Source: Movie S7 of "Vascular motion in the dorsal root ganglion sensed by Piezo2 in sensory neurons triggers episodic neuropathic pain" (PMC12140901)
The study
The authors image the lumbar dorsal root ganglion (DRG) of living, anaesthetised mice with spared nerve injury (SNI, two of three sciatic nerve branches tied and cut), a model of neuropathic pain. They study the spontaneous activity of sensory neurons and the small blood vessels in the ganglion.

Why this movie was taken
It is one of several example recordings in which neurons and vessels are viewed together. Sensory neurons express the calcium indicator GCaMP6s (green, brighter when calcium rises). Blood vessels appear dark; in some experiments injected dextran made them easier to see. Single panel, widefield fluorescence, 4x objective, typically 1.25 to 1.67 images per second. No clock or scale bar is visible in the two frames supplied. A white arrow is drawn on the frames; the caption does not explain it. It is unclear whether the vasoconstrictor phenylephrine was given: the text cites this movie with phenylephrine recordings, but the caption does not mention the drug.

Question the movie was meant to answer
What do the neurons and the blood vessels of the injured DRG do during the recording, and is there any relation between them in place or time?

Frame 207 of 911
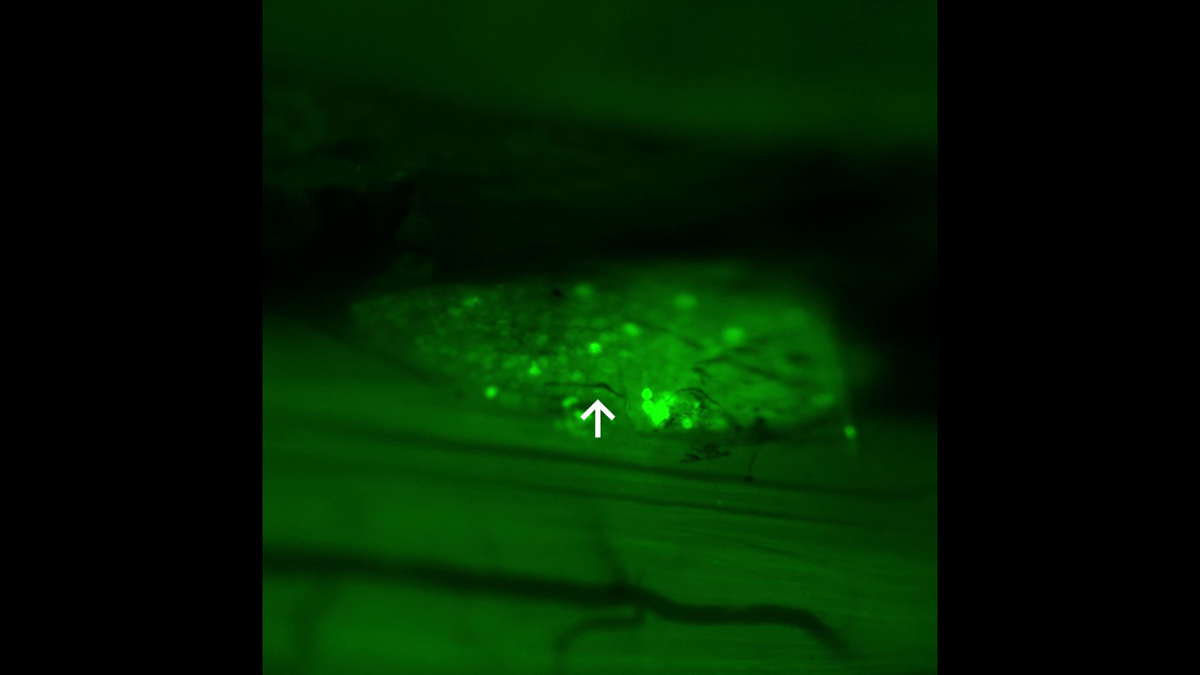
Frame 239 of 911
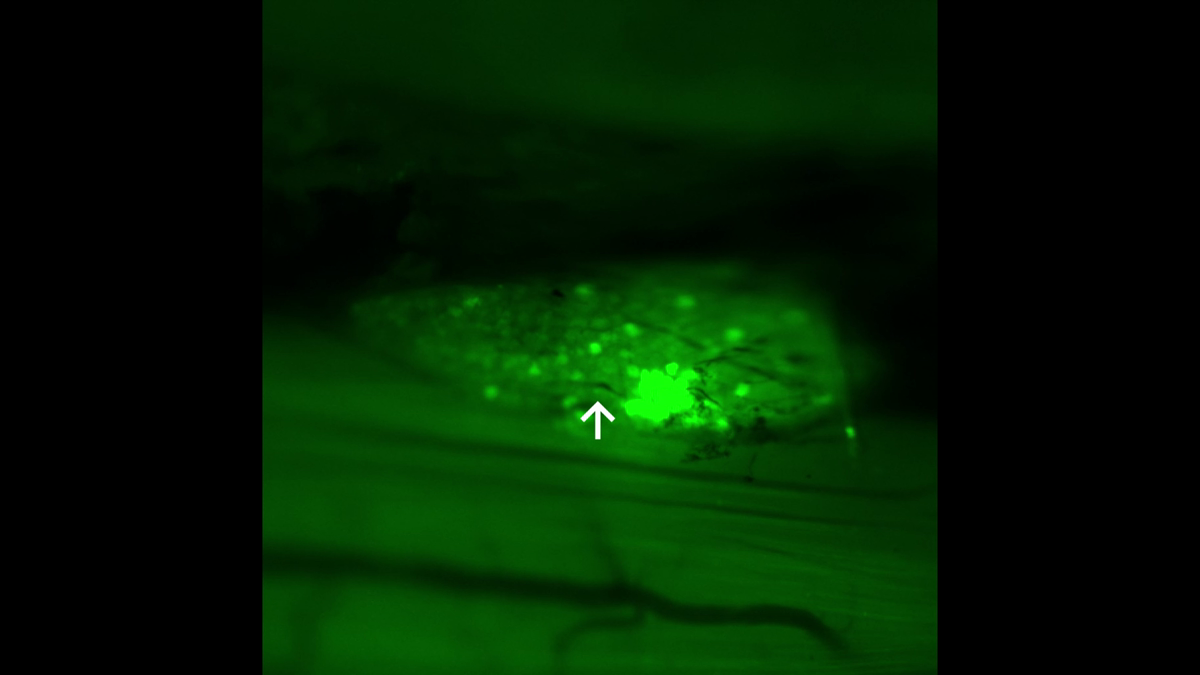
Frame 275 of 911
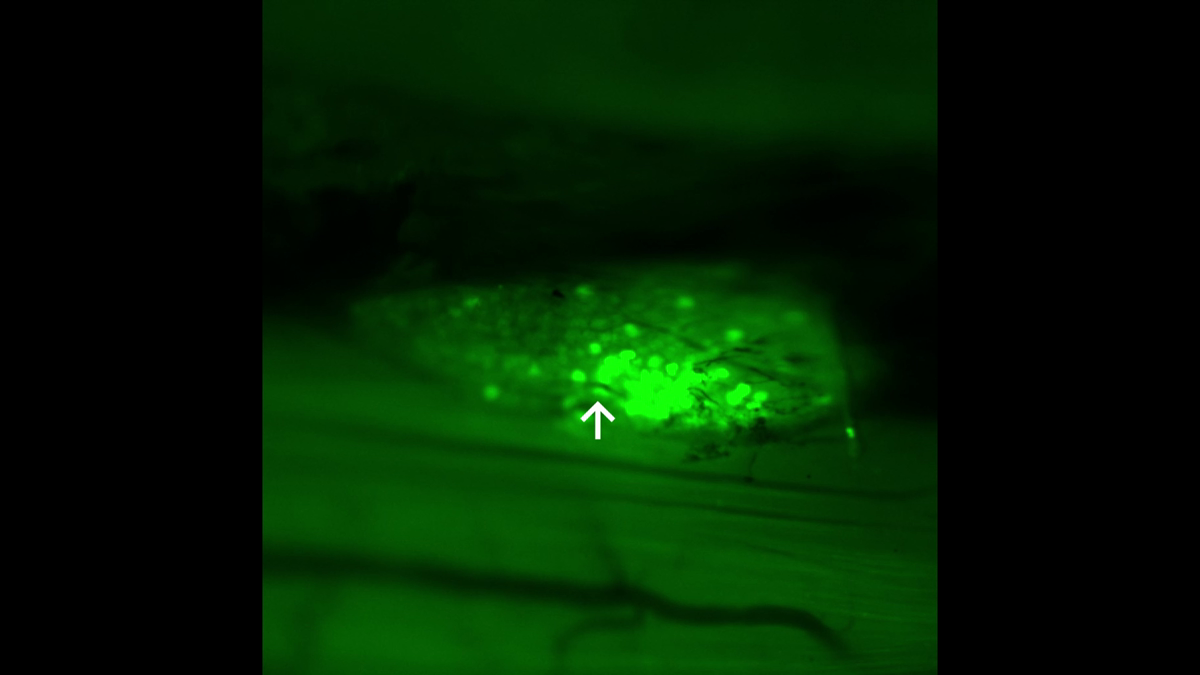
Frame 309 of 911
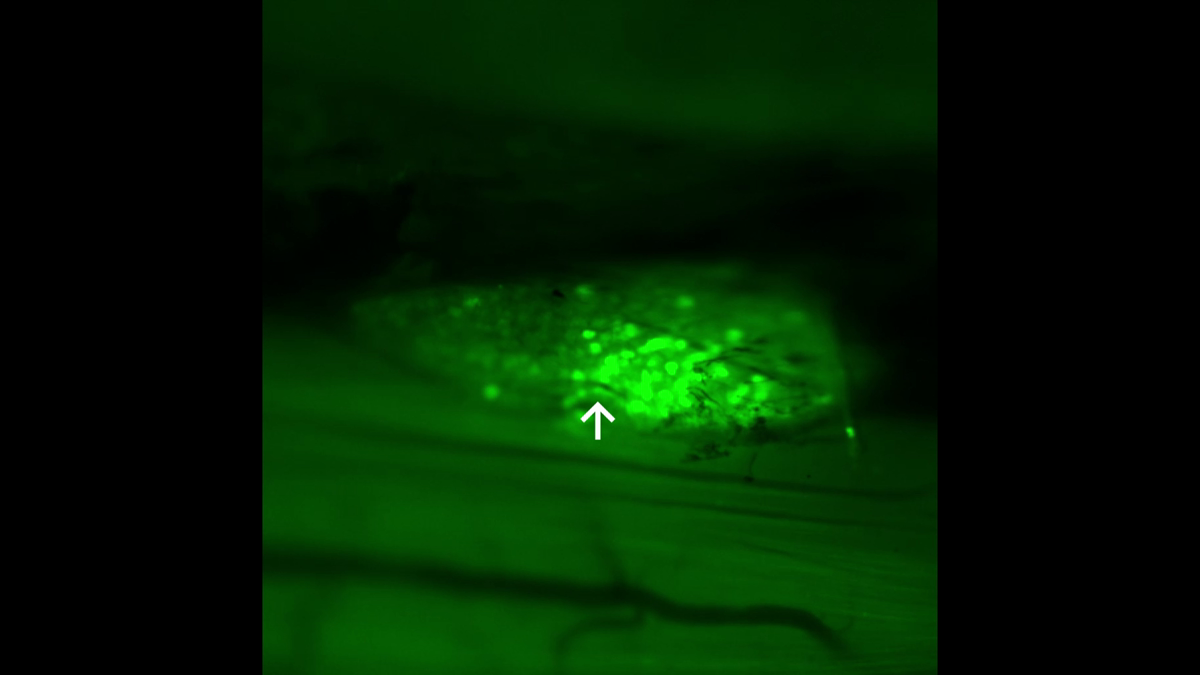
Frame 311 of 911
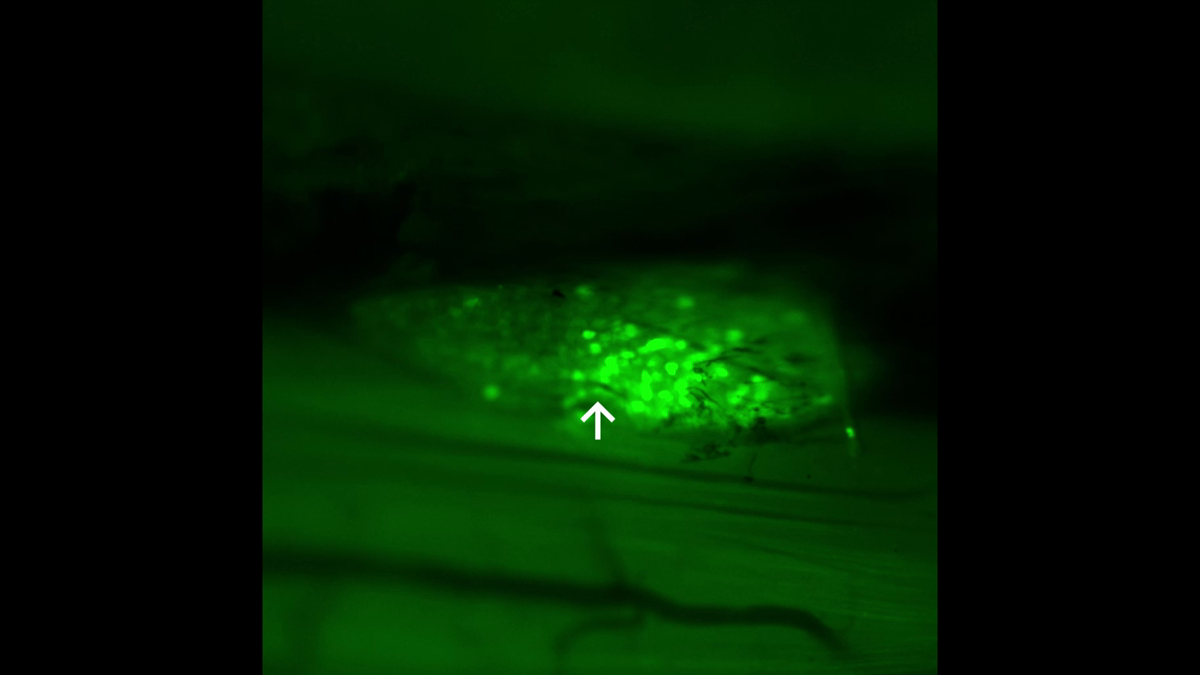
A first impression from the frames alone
A very slow, self-limited wave of calcium recruits at least 45 neighbouring neurons and recovers roughly in order of recruitment. Seen: recruitment moves outward at about one soma diameter per 7-9 s, individual cells stay bright for tens of seconds, early cells fade first, and no wave returns. Established: spike conduction is far faster, and cortical spreading depolarisation, at millimetres per minute, is also faster than this if somata are tens of micrometres wide. Inference: a diffusible signal such as potassium or ATP, or stepwise satellite-glia relay, may carry a ganglionic form of slow spreading depolarisation. Ordered recovery suggests each cell has a limited active period.

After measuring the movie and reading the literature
A "simultaneous" pain-neuron burst spreads slowly outward
In an injured mouse ganglion, one burst of activity began in a few sensory neurons at the edge and spread outward to over 50 neighbours, far too slowly for nerve impulses; 3 of 5 bursts tested in four movies spread this way, and what carries the spread is untested.

After nerve injury, groups of neighbouring sensory neurons in the dorsal root ganglion light up together. The source paper calls this simultaneous firing, triggered by small moving vessels through Piezo2. The large event in Movie S7 is not simultaneous. The same outward order holds in 3 of 5 events tested, not in all, and its cause is untested.

In S7 the ganglion is quiet until about frame 193. A few cells at its lower border brighten, then recruitment expands for over 100 frames. Among 52 glow-subtracted peaks beyond the five first, onset rises with distance (rho 0.83; permutation limit 0.28). A looser count gives 113 units and rho 0.76. The front moves 0.8-1.1 pixels per frame, about 3-6 micrometres per second if the inferred scale and frame rate hold; time could be off twofold. Drift is at most 3 pixels.

The vessel-poke event in S8 (rho 0.68) and one S5 event (0.58) also pass. S6 fails with only 14 peaks, and another S5 event runs opposite (-0.49). S4 has no usable strict test. The uninjured control S9 shows no cluster in sampled frames, but could not be counted.

Ordered recovery is weaker. Onset and decay correlate (rho 0.55), but late cells stay on for less time, and a whole-field brightness drop at frame 311 cuts across the decay.

Two explanations are level: a local trigger followed by a diffusible or glial signal, or a vascular or pressure change that itself spreads (about 38% each). Against strict cell-to-cell relay, some cells light ahead of the front, and new cells are no nearer to active ones than in shuffled data, even farther in three events. For the vascular view, Piezo2 loss suppresses clusters, and the arrowed vessel, ending about 30 pixels from the first cells, darkens before onset. That darkening follows focus, however, and the vessel is similarly dark later with no event. I did not track its displacement. Spreading depolarisation is unsupported: nothing here reports voltage or potassium.

The paper plots staggered rises in Fig. 5D, but what I read gives no spatial order or speed; Figs 3, 4, 7 and 8 were not viewed. Of papers opened, a P2X7 study comes nearest, suggesting that glia may carry calcium waves to neurons. The original cluster-firing paper could not be found. Poking a vessel with P2 receptors or glial coupling blocked would decide: a relay predicts that only the first cells fire, a vascular cause an unchanged map.

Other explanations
1. A spreading vascular or pressure change, each neuron sensing its own vessel through Piezo2 (about 38%). For: authors' pharmacology and genetics; clusters on vessel branches; the arrowed vessel's visible end lies only about 30 px from the first cells; its darkness rises from about 20 at frame 160 to about 29 at 195, before onset, and again during the event; it later has another shape. Against: the rise parallels ganglion focus (left sharpness about 3.5 to 5.2; rho 0.89 outside the event); by eye the vessel is unchanged over 183-199; similar darkness at 650-750 without a cluster. Displacement was not tracked and vessels under the saturated core cannot be followed, so this rival is not excluded.
2. Common slow drive with threshold varying by distance (about 16%). For: late cells last less long; recovery is compressed; Fig. 5D has staggered rises and a shared fall near 60 s. Against: no independent measure of a drive.
3. Artefact of glow, focus or drift (<5% for the spread). Drift <=3 px; glow subtraction strengthens the relation. Saturation does inflate counts and the 311 step distorts recovery.
4. Fast spike spread with slow indicator (<3%): onsets differ by over 100 frames.

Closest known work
Nearest opened: PMC12140901 (source). Same events, seen as simultaneous and vessel-driven; staggered traces plotted (Fig. 5D). Left as new: the outward spatial order and its speed, in 3 of 5 events. PMC9330736 (opened by keyword): BzATP activates satellite glia and neurons in living DRG and says glia may take part in calcium waves spreading to neurons; differs in being drug-evoked and ordered by cell type. PMC9908980 (opened by keyword): synchronous DRG activity after SNI through purinergic signalling at the nerve injury; no spreading front in the passages returned. PMC7148261, PMC4064533: abstracts only, neuron-glia cross-talk. Zheng 2022 Neuron (first cluster-firing report) and the coupled-activation paper were not found and not read; either could already describe the spread.

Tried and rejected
First origin estimate was wrong because of left-side flickers (rho 0.40); redone with exclusions. Contact-relay test: not supportive in S7, opposite in S8, S5 and S4 861-925. Diffusion-like square-root growth: fits worse than a line with intercept. S4 501-575: discarded, clip change at 501. S9 automated count: unusable, focus swings. A check crashed. Arrowed vessel: no change by eye over 183-199, but displacement not tracked. My first version put the vessel 60 px from the first cells; its visible end is about 30 px away. Frame-to-image rate and phenylephrine use: could not be checked.

